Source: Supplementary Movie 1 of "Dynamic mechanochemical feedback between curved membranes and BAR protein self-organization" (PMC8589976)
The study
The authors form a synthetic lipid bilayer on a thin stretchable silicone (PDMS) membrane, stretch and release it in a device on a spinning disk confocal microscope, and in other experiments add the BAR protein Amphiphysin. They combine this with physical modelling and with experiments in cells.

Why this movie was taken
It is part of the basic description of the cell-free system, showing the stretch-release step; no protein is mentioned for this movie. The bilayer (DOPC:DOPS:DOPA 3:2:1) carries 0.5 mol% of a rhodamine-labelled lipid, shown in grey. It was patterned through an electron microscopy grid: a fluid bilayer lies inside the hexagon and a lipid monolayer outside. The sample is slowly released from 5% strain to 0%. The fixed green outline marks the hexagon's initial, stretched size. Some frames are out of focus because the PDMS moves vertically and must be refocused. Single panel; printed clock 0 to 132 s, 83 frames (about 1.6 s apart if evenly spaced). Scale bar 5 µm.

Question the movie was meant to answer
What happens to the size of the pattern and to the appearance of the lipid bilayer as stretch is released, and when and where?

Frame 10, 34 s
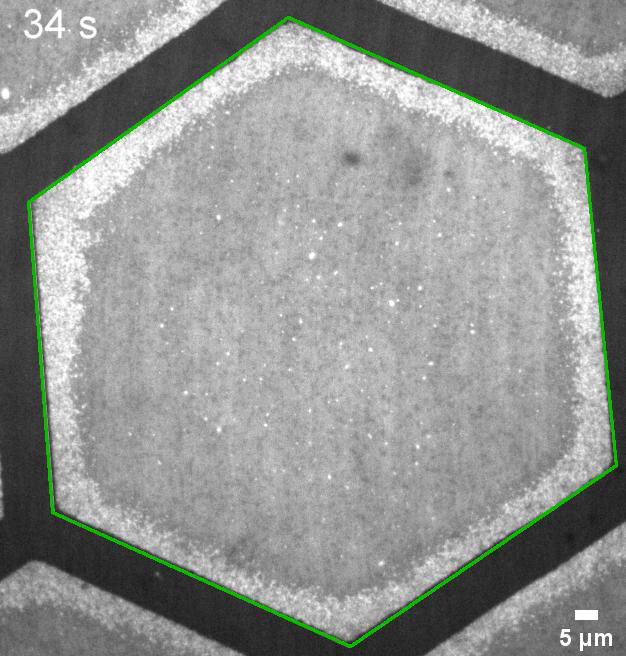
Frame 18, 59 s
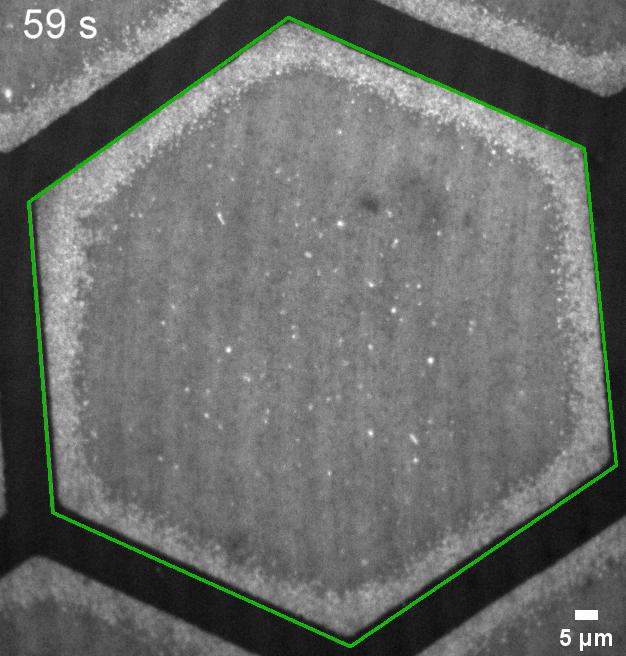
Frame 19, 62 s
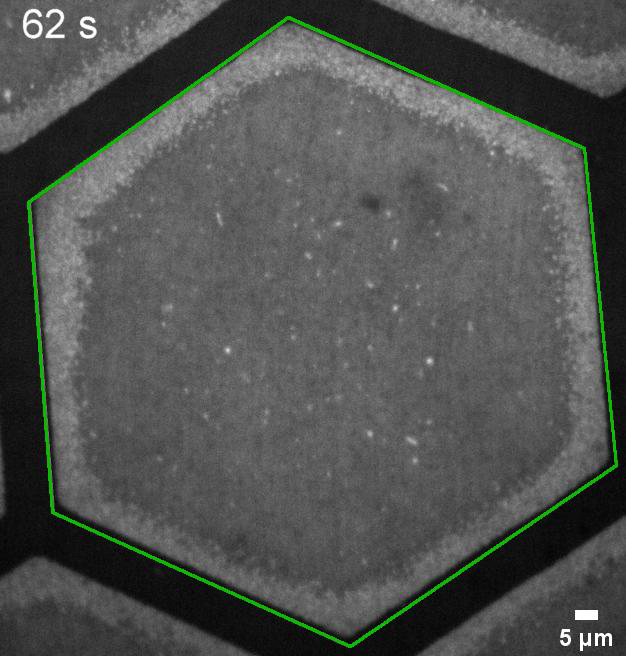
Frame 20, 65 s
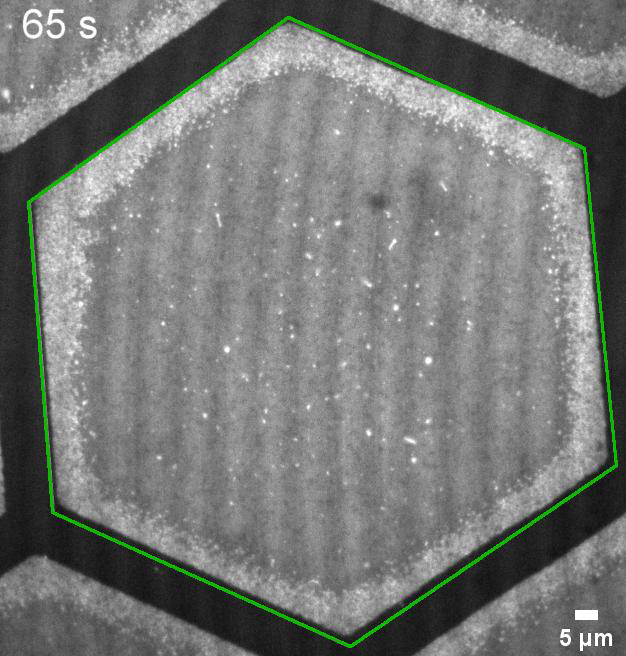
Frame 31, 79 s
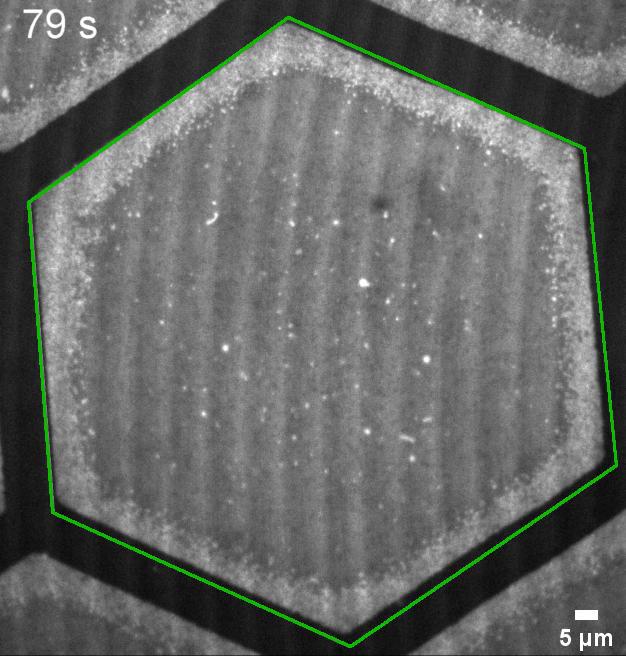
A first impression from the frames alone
A bud- and tube-poor zone may separate the beaded fringe from the tube-forming interior. Seen: resolvable buds and rods concentrate in the central part of the patch, and beads crowd the inner edge of the border band. In the lower-left close-ups, the strip between them holds only a few faint spots, from the first clear buds through the last sharp views. Inference: fringe beads may absorb the excess area near the edge first. That would keep local tension too high for buds or tubes, so each population would have its own lipid catchment. Frictional coupling to the support could set the zone's width. Alternatives are a different adhesion near the border, or a tilted or curved focal plane. The beads being sharp in the same frames argues partly against focus. The notes describe the beads but not this spacing.

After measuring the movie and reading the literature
Membrane buds are sparse beside the beaded rim
In two of five stretched-and-released artificial membrane patches examined, buds are sparser in a strip just inside the beaded rim than in the middle; why is untested.

The cause of this pattern cannot be decided here: there is no z-stack, lipid tracking or varied release rate, and the one spatial test of the bead idea came out against it. What is seen is a bud-poor strip in 2 of 5 stretched-and-released patches.

In Movie 1, as strain is released, excess lipid appears as buds and tubes across the interior and as beads along the inner edge of the bright band. From 5 to 15 um inside the fringe, bodies number 3.2 per 1000 um2 when buds are first clear (frame 10), against 12.8 in the centre; at the end 24.7 against 40.5. The strip is below the centre in 58 of 60 side-by-frame comparisons; the upper-left side breaks the rule twice. It is a gradient reaching 15-20 um, and it partly fills with time. It is not special to the left and lower left.

Detection does not explain it in Movie 1: planted spots are recovered about equally in strip and centre, and widths are similar. Dark pits fall slightly towards the edge, much less than buds.

The proposal that beads absorb excess area first is not shown. At frame 10 beads, buds and gap are all present, after three soft frames. Sides with more beads do not have emptier strips. A few bright spots before release already favour the centre, so a border difference in adhesion or stored liposomes fits nearly as well.

Movie 3, a protein-free patch followed for 25 minutes, gives mixed support. Faint spots beside the rim fall from 36.7 to 7.9 per 1000 um2 while the deep interior falls from 37.4 to 27.4, and rim beads nearly double. But the gap in bright bodies is as strong at its first frame as at its last, and detection there was not tested with planted spots. Movie 9 has dense beads and no gap; Movies 2 and 4 show at most a slight dip.

The source passages, Fig. 1 and review file do not mention the strip; Fig. 3 and the supplementary figures were not opened. The nearest paper opened reports that gradual de-stretch sends membrane to the edge of cells instead of into reservoirs (PMC4490354). What is left as new is a measured strip in a synthetic bilayer, in two patches, with its cause open. Deciding tests: z-stacks, photobleaching across the strip, and varied release rate and patch size.

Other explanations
1. A border difference set before release (adhesion, friction, leftover liposomes) from plasma treatment under the grid. Probability 0.35. For: bright spots are already fewer in the strip before buds (1.0-1.3 against 1.9-4.8, very few objects); Movie 3's bright-body gap is already full at its first frame; gap differs between patches; authors say plasma treatment can cause local inhomogeneities. Against: does not by itself predict selective loss of faint spots in Movie 3. Adhesion was not measured.

2. Excess lipid near the border escapes into the bright band, without beads as the sink. Probability 0.12. Band-to-interior brightness was too unstable to test it.

3. Focus tilt, field curvature or uneven light. Probability 0.08. Against: equal recovery of planted spots, similar widths, nearly all sides, sharp fringe beads. For: pits also decline slightly to the edge; no z-stack exists; Movie 3 was not tested this way.

4. Chance clustering in single patches. Probability 0.05. Two patches agree, but two to three others do not clearly.

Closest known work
Nearest: PMC4490354 (opened by passages). Cells; gradual de-stretch reduces reservoirs and leads to membrane accumulation at the cell edge, explained by friction. Same: edge storage competing with interior protrusions on slow release. Left as new: a measured bud-poor strip beside the rim of a protein-free supported bilayer, in 2 of 5 patches; the mechanism is not shown to be the same.

PMC8589976 (source, opened by passages): same system, no spatial analysis found.

PMC13217610 (opened by passages): supported bilayers on glass store extra lipid in a tubular border; no stretch, no depleted strip.

Not read: Staykova 2011 PNAS, Staykova 2013 PRL and Stubbington 2017 Soft Matter, cited; they did not turn up in the search and could contain this.

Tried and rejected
- Low-threshold peaks (0.06) include texture noise and weaken the gap; 0.10 and higher used.
- Band-to-interior brightness: unstable from striped illumination and gap level.
- Frames 68-70: near-zero background and failed registration in 68 and 70; not used.
- First whole-movie run printed nothing; rerun.
- Bead-rich sides having emptier strips: not found.
- Radius from image centre versus distance from fringe: far subsets too small (72-531 um2). They are sparser in frames 10-50 but not at frame 83 (strip 29.1 far against 24.4 near), so a radial effect is not separated.
- Movie 4: border cropped, uneven light; inconclusive.
- Not run: planted spots in Movie 3; neighbouring patches in Movie 1.

